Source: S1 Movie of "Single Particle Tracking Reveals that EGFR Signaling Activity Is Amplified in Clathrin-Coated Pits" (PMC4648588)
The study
The authors track single EGFR particles in the basal plasma membrane of living MCF-7 cells by TIRF microscopy, and relate the receptor's mobility and aggregation to its signaling activity.

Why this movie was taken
It is the basic dual-color recording of receptor and activity probe. Serum-starved cells express SNAP-tagged EGFR, labeled on the cell surface with the dye Cy3, and EGFP-PTB, the domain of Shc that binds phosphorylated tyrosines in the EGFR tail. EGFP-PTB in the cytosol gives a blurred background. Top row: unstimulated cell; bottom row: after 10 min with 16 nM EGF (whether it is the same cell is not stated). Left: Cy3-SNAP-EGFR; middle: EGFP-PTB; right: overlay, EGFR red and PTB green. The two channels were excited alternately, about 15 frames per second each, at 37°C. The clock runs from 0.0 to 10.0 s. Scale bar 5 µm.

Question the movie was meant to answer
How do single receptors move, and how is the PTB probe distributed relative to them, without and with EGF?

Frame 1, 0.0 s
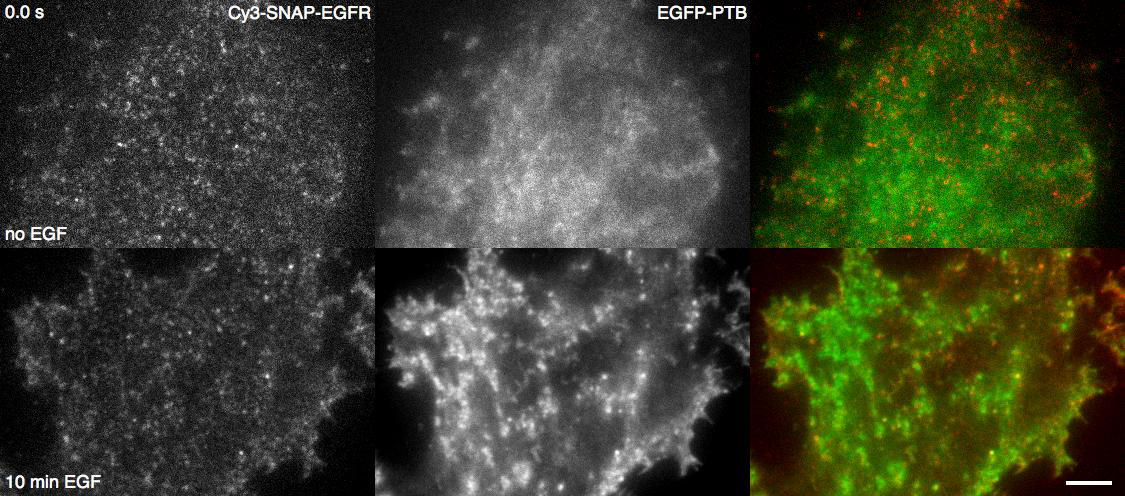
EGFR is a receptor tyrosine kinase. EGF binding outside the cell stabilises receptor dimers, whose kinase domains phosphorylate tyrosines in each other's cytoplasmic tails. Shc docks on these through its PTB domain and passes the signal toward Ras and ERK. Here the isolated PTB domain reports where phosphorylated tails lie, while Cy3 marks individual receptors or small clusters at the basal membrane. The experiment asks how receptors move and whether the probe joins them once EGF is present.

In the starved cell, EGFR is dispersed over the basal membrane as many small, mostly dim spots. PTB is mostly a haze with faint, low-contrast mottling and no bright puncta, so most of the probe is probably free in the cytosol and few tails are phosphorylated.

After 10 min of EGF, PTB is concentrated in puncta and patches and along a spiky cell margin, and some puncta coincide with EGFR spots, as expected if it is docked on active receptors. Many PTB patches lack an equally strong Cy3 signal; unlabelled receptors could account for these, though membrane folds or close adhesion to the glass could also contribute, especially at the margin. The receptors remain largely punctate, some of them bright, possibly small aggregates. Mobility cannot be judged from one frame.

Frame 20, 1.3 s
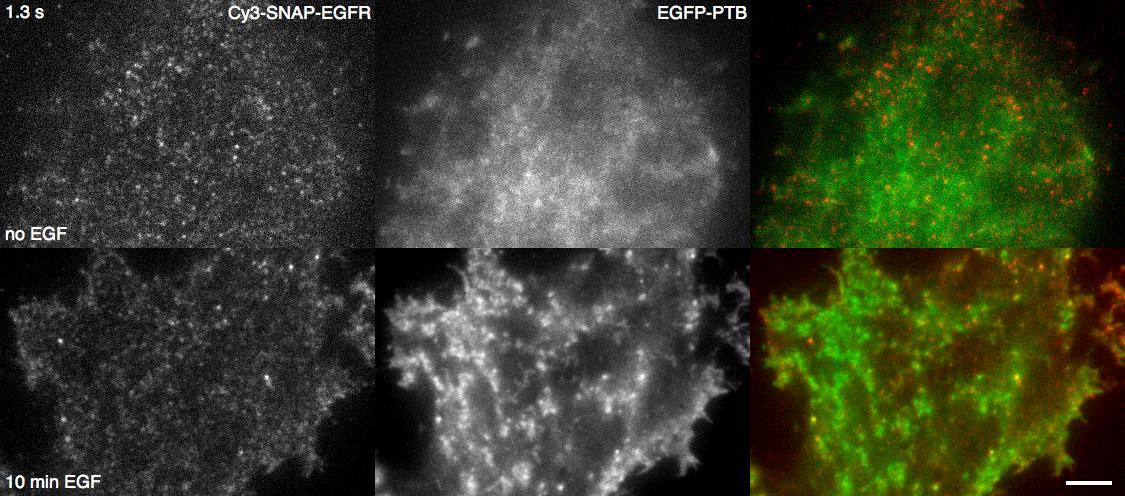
In the starved cell, EGFR spots rearrange within fractions of a second: most dim ones cannot be matched to a spot at the start, as expected for receptors diffusing in the membrane, although dye blinking and noise add to the turnover. A few stay nearly in place, and some regions remain receptor-rich while the spots within them reshuffle, so mobility is not uniform. The faint PTB mottling hardly changes and no probe moves with the shifting receptors, which supports the view that few tails are phosphorylated.

In the EGF-treated cell, several bright EGFR spots hold their positions, most of them on PTB puncta or patches, while dimmer spots around them still change. These may be aggregates slowed by their size or held by the cytoskeleton or endocytic coats. The PTB pattern barely changes, so the docking sites are stable over this second. Individual domains may still exchange there: for the related SH2 domains, unbinding from receptors is on the order of once per second, and clustered sites favour rebinding [PMC4841779]. One bright, held EGFR spot near the left margin has almost no matching PTB, so neither brightness nor holding predicts docking.

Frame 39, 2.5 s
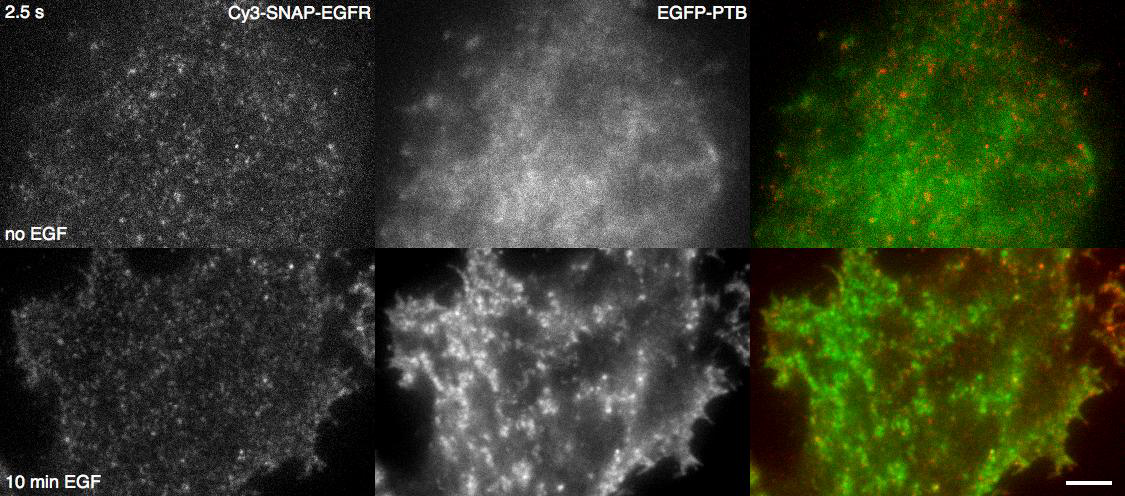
In the starved cell, EGFR keeps a mixed mobility: most dim spots reshuffle, but one bright spot near the middle stays in place throughout this second, and a small receptor group nearby remains in the same patch while its shape flickers. No PTB punctum sits on the fixed spot, and the group lies over a patch where PTB was already faintly raised, with no new recruitment. If the fixed spot is a receptor rather than dye on the glass, it is held without detectable docking, perhaps by the cortical cytoskeleton or a coated pit, so slow movement alone need not report activation.

In the EGF-treated cell, the bright EGFR spot on the interior PTB punctum holds until about 2.3 s, then dims to roughly half and shifts by about 0.3 µm. PTB at the original position falls by about a third at the same moment. Cy3 blinking or bleaching alone would not lower the probe, so part of the active cluster has more likely moved off or shifted, or the membrane has lifted slightly from the glass. Elsewhere the bright upper-margin EGFR spot stays put and the wider PTB pattern holds.

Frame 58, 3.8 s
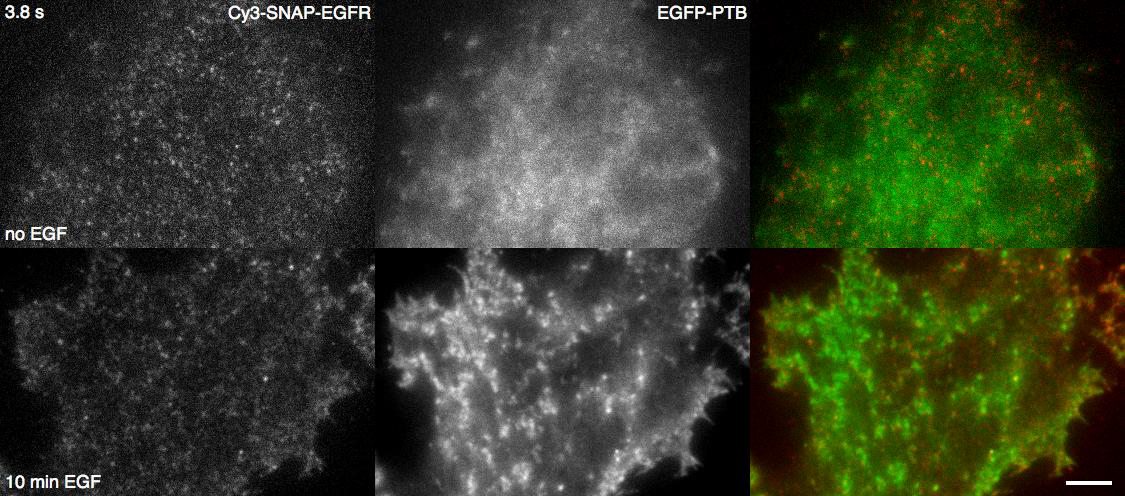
In the starved cell, most EGFR keeps redistributing: the compact receptor group near the middle breaks up into scattered dim spots by about 2.8 s, so its confinement was temporary. A receptor-rich patch persists by the right margin while its spots reshuffle, beside a curved band of PTB. Extra membrane or closer contact with the glass could raise both signals there without docking. The bright mid-cell spot still has not moved and looks sharper than most receptor spots, so dye stuck to the glass remains possible beside a held receptor. A second fixed spot switches on at 3.1 s about 8 µm away and flickers in place. PTB at its site is low and does not change, so it recruits no detectable probe.

In the EGF-treated cell, EGFR on the interior PTB punctum brightens again from about 2.9 s and holds to 3.8 s, and PTB there recovers with it. The joint return suggests the same active cluster, reassembled or back against the glass, rather than simply a dye leaving its dark state. The upper-margin EGFR spot and the wider PTB pattern hold, extending the docking sites' stability to nearly four seconds.

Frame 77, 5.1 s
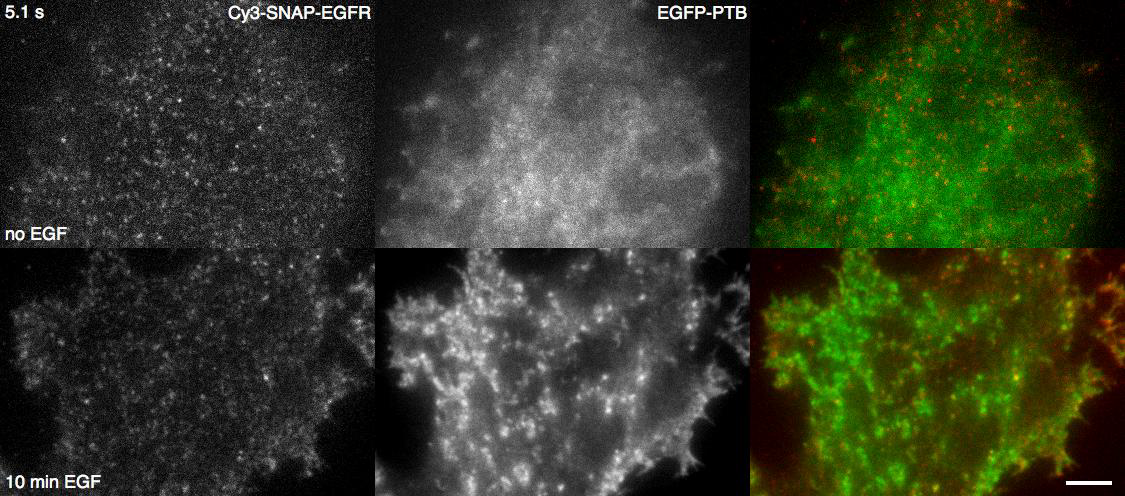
In the starved cell, EGFR shows slow travel as well as reshuffling and holding. One bright receptor spot right of the middle can be followed with fair confidence from 3.8 to 5.1 s as it shifts about 2 µm inward, probably a diffusing receptor or small cluster. Another appears toward the left by 4.7 s and stays put to 5.1 s. PTB forms no punctum with either, so neither shows detectable docking. The fixed mid-cell spot drops sharply to about half its brightness at 5.0 s, as if one of two dyes went dark; a held receptor pair and dye stuck to the glass both remain possible. The second fixed spot, up and to its left, brightens but still blinks.

In the EGF-treated cell, EGFR stays on the interior PTB punctum while its Cy3 signal fluctuates, favouring a retained active cluster. The upper-margin EGFR spot drops to about half at 4.0 s but remains in place, and the local PTB signal halves within about 0.2 s. Loss of some receptors with their bound probe, or a small lift of the membrane, fits this better than bleaching of one dye. Another EGFR spot about 3 µm away holds to 5.1 s, and the wider PTB pattern hardly changes.

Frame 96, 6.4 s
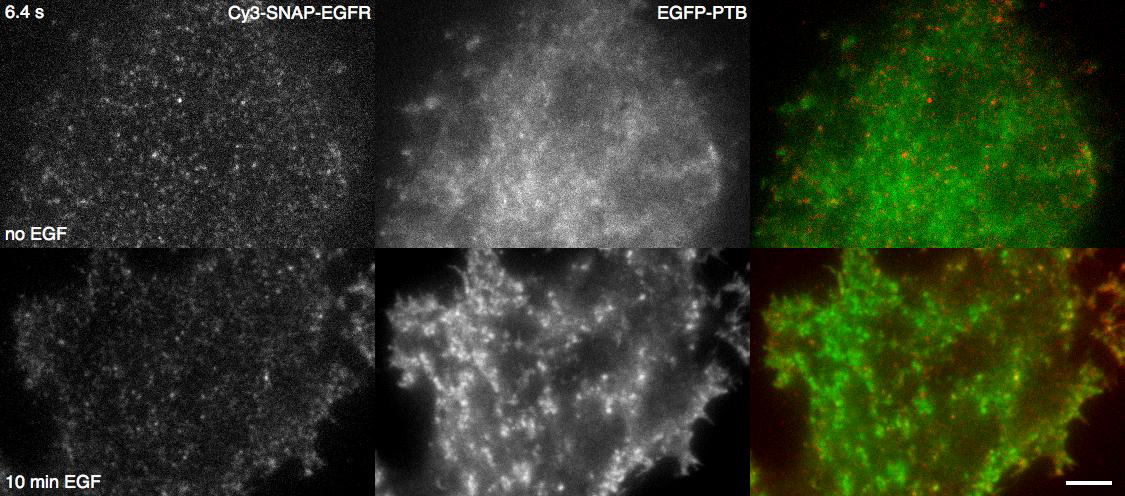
In the starved cell, most EGFR continues to diffuse and reshuffle. The receptor tracked moving inward is lost by about 5.3 s, while the held spot toward the left lasts to about 5.5 s. Left of the middle, two bright receptor spots lie about 1 µm apart at 6.0 s, overlap as one elongated spot at 6.1-6.2 s, are separate again at 6.2-6.3 s and leave one compact spot at 6.4 s. They may have met briefly, perhaps in an unliganded encounter, but in such a crowded membrane passing within the resolution limit or one dye going dark looks similar. No PTB punctum forms there. Two fixed spots remain distinct: the mid-cell one stays at about half its earlier brightness, while the other, about 8 µm away, blinks off near 5.5 s and then shines steadily from 5.7 s.

In the EGF-treated cell, EGFR remains on the interior PTB punctum throughout, with small fluctuations and a steady probe signal. An upper-margin receptor spot also holds. The PTB pattern is essentially unchanged, so the docking sites persist while mobile receptors turn over around them.

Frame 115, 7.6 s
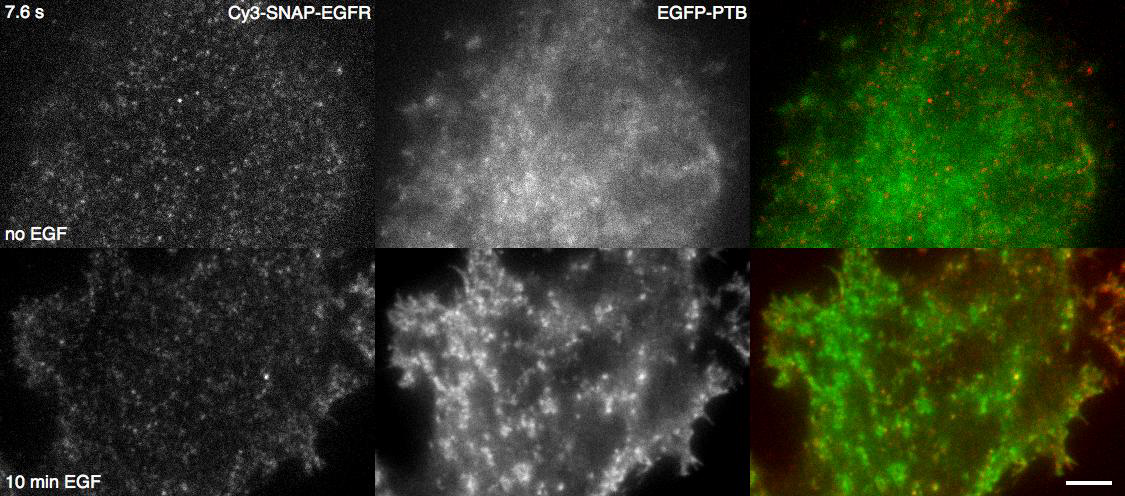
In the EGF-treated cell, EGFR stays on the interior PTB punctum and its Cy3 signal rises modestly to a strong, compact spot by 7.2-7.6 s, consistent with a held active cluster. The brightening could mean that more labelled receptors joined, but PTB there stays nearly level, so dyes returning from a dark state explain it equally well. An upper-margin receptor spot also holds, with some flicker, and the wider PTB pattern is essentially unchanged.

In the starved cell, the fixed mid-cell spot goes dark at 6.8 s and does not return by 7.6 s. Having first halved and then vanished, it behaved like two dyes bleaching in turn on one immobile object. The second fixed spot stays bright, without a PTB punctum. The compact spot left by the possible encounter fades and disperses by about 6.7 s, so any pairing was brief or its dye went dark. Right of the middle, one receptor spot is held for only about 0.3 s, from 7.1 to 7.3 s, and another near the margin appears at 7.3 s and stays to 7.6 s, neither with a new PTB punctum. Most other receptors keep reshuffling, so brief holding occurs here without detectable docking.

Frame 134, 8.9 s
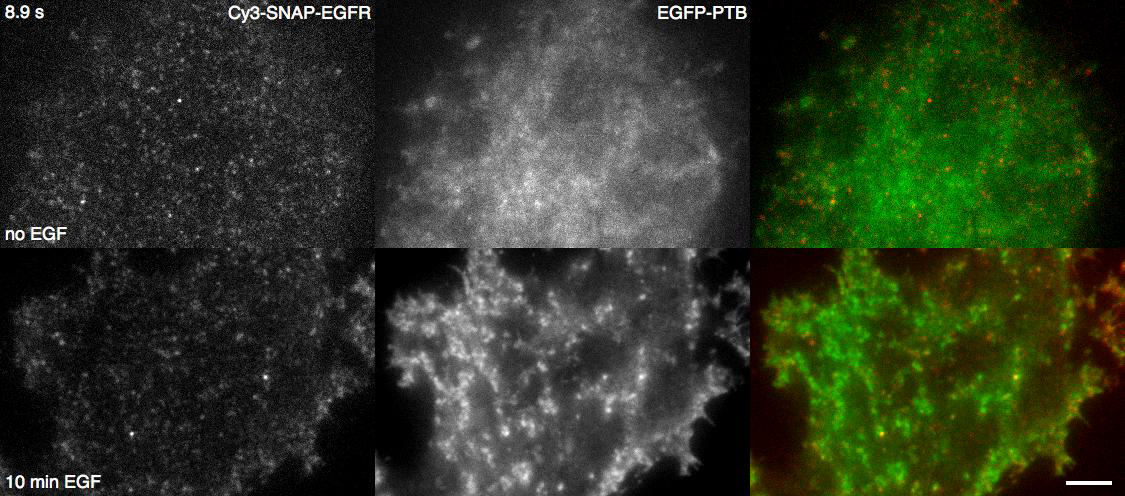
In the EGF-treated cell, EGFR and its probe now gather together at a lower-left site. A dim receptor spot lies beside a PTB punctum there from about 7.6 s; from 8.2 to 8.6 s the receptor signal shifts about 0.4 µm onto it and brightens strongly. The PTB punctum, steady until then, rises in the same half second and is about 70% stronger by 8.9 s. A mere return of dark Cy3 would not raise PTB, so arrival of active receptors carrying or recruiting probe is likelier, perhaps capture by an endocytic coat, though movement of the membrane toward the glass could lift both signals. EGFR also remains on the interior PTB punctum, and the wider PTB pattern is unchanged.

In the starved cell, a minority of EGFR stays held while most receptors keep reshuffling. Two receptor spots in the lower middle and one toward the left keep almost the same positions, with flicker, and the left one is brightest at the end. The two lower-middle spots lack a PTB punctum, but the left one sits on a weak, steady PTB spot. That could be slight ligand-independent phosphorylation, which other work finds when EGFR is abundant [PMC4716840], or membrane closer to the glass. The remaining fixed spot stays bright, again without PTB.

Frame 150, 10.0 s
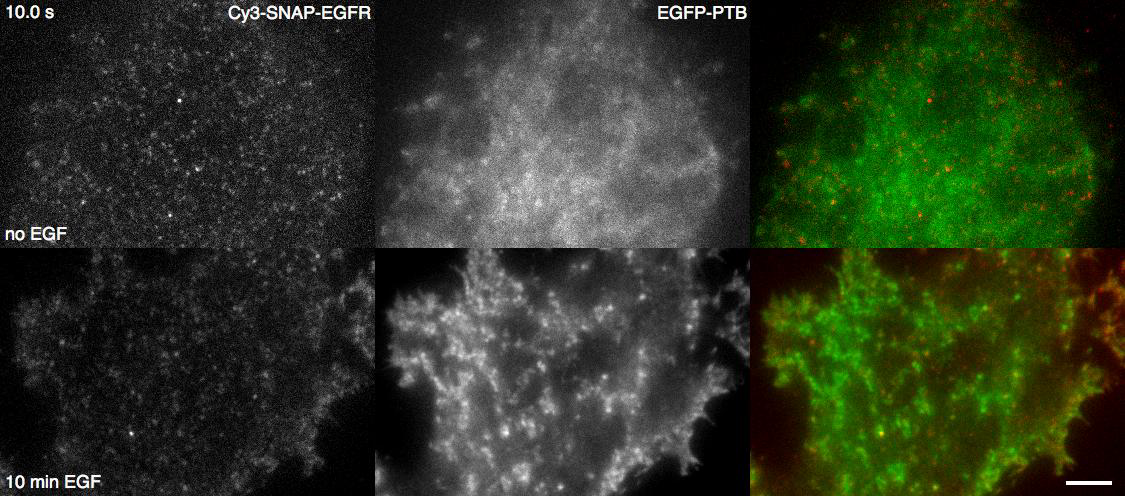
In the EGF-treated cell, the cluster on the interior PTB punctum weakens: EGFR falls from about 9.2 s to roughly 40% by 10.0 s without being lost, and PTB there falls by nearly half over the same time. Bleaching or blinking of Cy3 alone would leave the probe unchanged, so undocking with departure of receptors, internalisation, or a lift of the membrane away from the glass is likelier. The lower-left EGFR spot and its strengthened PTB punctum stay, and the wider PTB pattern persists, so this is local.

In the starved cell, the two held lower-middle spots last to 10.0 s, each followed for about 3.5 s, without distinct PTB puncta; the left one remains, weaker, on its faint PTB spot. Two bright spots at 9.6 and 9.8 s lie about 4 µm apart, probably too far for one diffusing receptor.

Over ten seconds, EGFR mobility is mixed in both cells and Cy3 spots thin out as dye bleaches. Lasting PTB puncta are strong only with EGF, and only there does PTB rise and fall with individual EGFR spots. Holding alone therefore does not show activation.

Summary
EGF binding promotes EGFR dimerisation and phosphorylation of the receptor tails, where Shc's PTB domain can dock. PTB therefore reports active receptors, while Cy3 shows part of the receptor population.

In the starved cell, most EGFR spots rearranged within fractions of a second throughout, as expected for diffusion, although dye blinking and noise contributed. One spot travelled about 2 µm between 3.8 and 5.1 s, and a possible encounter at 6.0-6.4 s was brief. Several spots stayed in place for seconds, including two sharp, fixed ones: one halved at 5.0 s and went dark at 6.8 s, the other lasted from 3.1 s to the end. PTB was mostly a haze with weak, stationary mottling that did not follow moving receptors, so most of it was probably free.

In the EGF-treated cell, PTB occupied puncta, patches and the spiky margin for all ten seconds. EGFR stayed on one interior PTB punctum throughout, dimming and shifting briefly at 2.3-2.9 s and weakening to about 40% after 9.2 s; PTB there fell both times. At a lower-left site, EGFR moved in and brightened at 8.2-8.6 s, and PTB rose by about 70%. Cy3 spots thinned in both cells, mostly from bleaching.

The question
The movie answers partly. The PTB difference is clear: mostly diffuse without EGF and concentrated with EGF, as the 0.0, 5.1 and 10.0 s frames all show. With EGF, about three quarters of EGFR spots lie in the most PTB-rich fifth of the membrane, and PTB steps up or down with sudden changes in individual EGFR spots. Without EGF, about two fifths lie in that fifth, still twice chance, but PTB there is the same whether or not a receptor is present, so shared membrane topography or slight basal docking is likelier than receptors carrying probe. Receptor motion is mixed in both cells. Simple tracking gives smaller typical displacements with EGF (median mean-square displacement over 0.27 s about 0.02 against 0.05 µm²), in line with other work in which ligand-bound EGFR is more confined or immobile [PMC10170156]. This is one field per condition, perhaps of different cells, with crowded spots, so it is suggestive only. Increased aggregation is not settled, and binding before 10 min is not recorded.

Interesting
1. PTB and EGFR rise and fall together at single sites in the EGF-treated cell (lower left at 8.2-8.6 s, upper margin at 4.0 s, interior after 9.2 s). Active clusters may arrive and leave with their probe, or the membrane may move in depth. Spillover of Cy3 into the probe channel is unlikely, since the starved cell shows no such coupling. Confidence is high in the coupling, moderate in the cause. Repeat with a phosphotyrosine-binding-dead PTB and a neutral membrane marker.

2. Some spots are held without detectable PTB: two sharp ones and two in the lower middle of the starved cell, and one near the left margin with EGF. Cytoskeletal corrals or coated pits could trap inactive receptors, but the sharp ones could be dye on glass. Confidence is moderate to low. Image a clathrin or actin marker, perturb each, and include cells lacking SNAP-EGFR.

3. The PTB:EGFR ratio is uneven in the EGF field: the membrane at the far right, perhaps a neighbouring cell, is EGFR-rich but relatively PTB-poor. Lower probe expression is likeliest; weaker phosphorylation is possible. Confidence in the cause is low. Stain for phospho-EGFR and total EGFR, with a membrane marker to correct for glass contact.

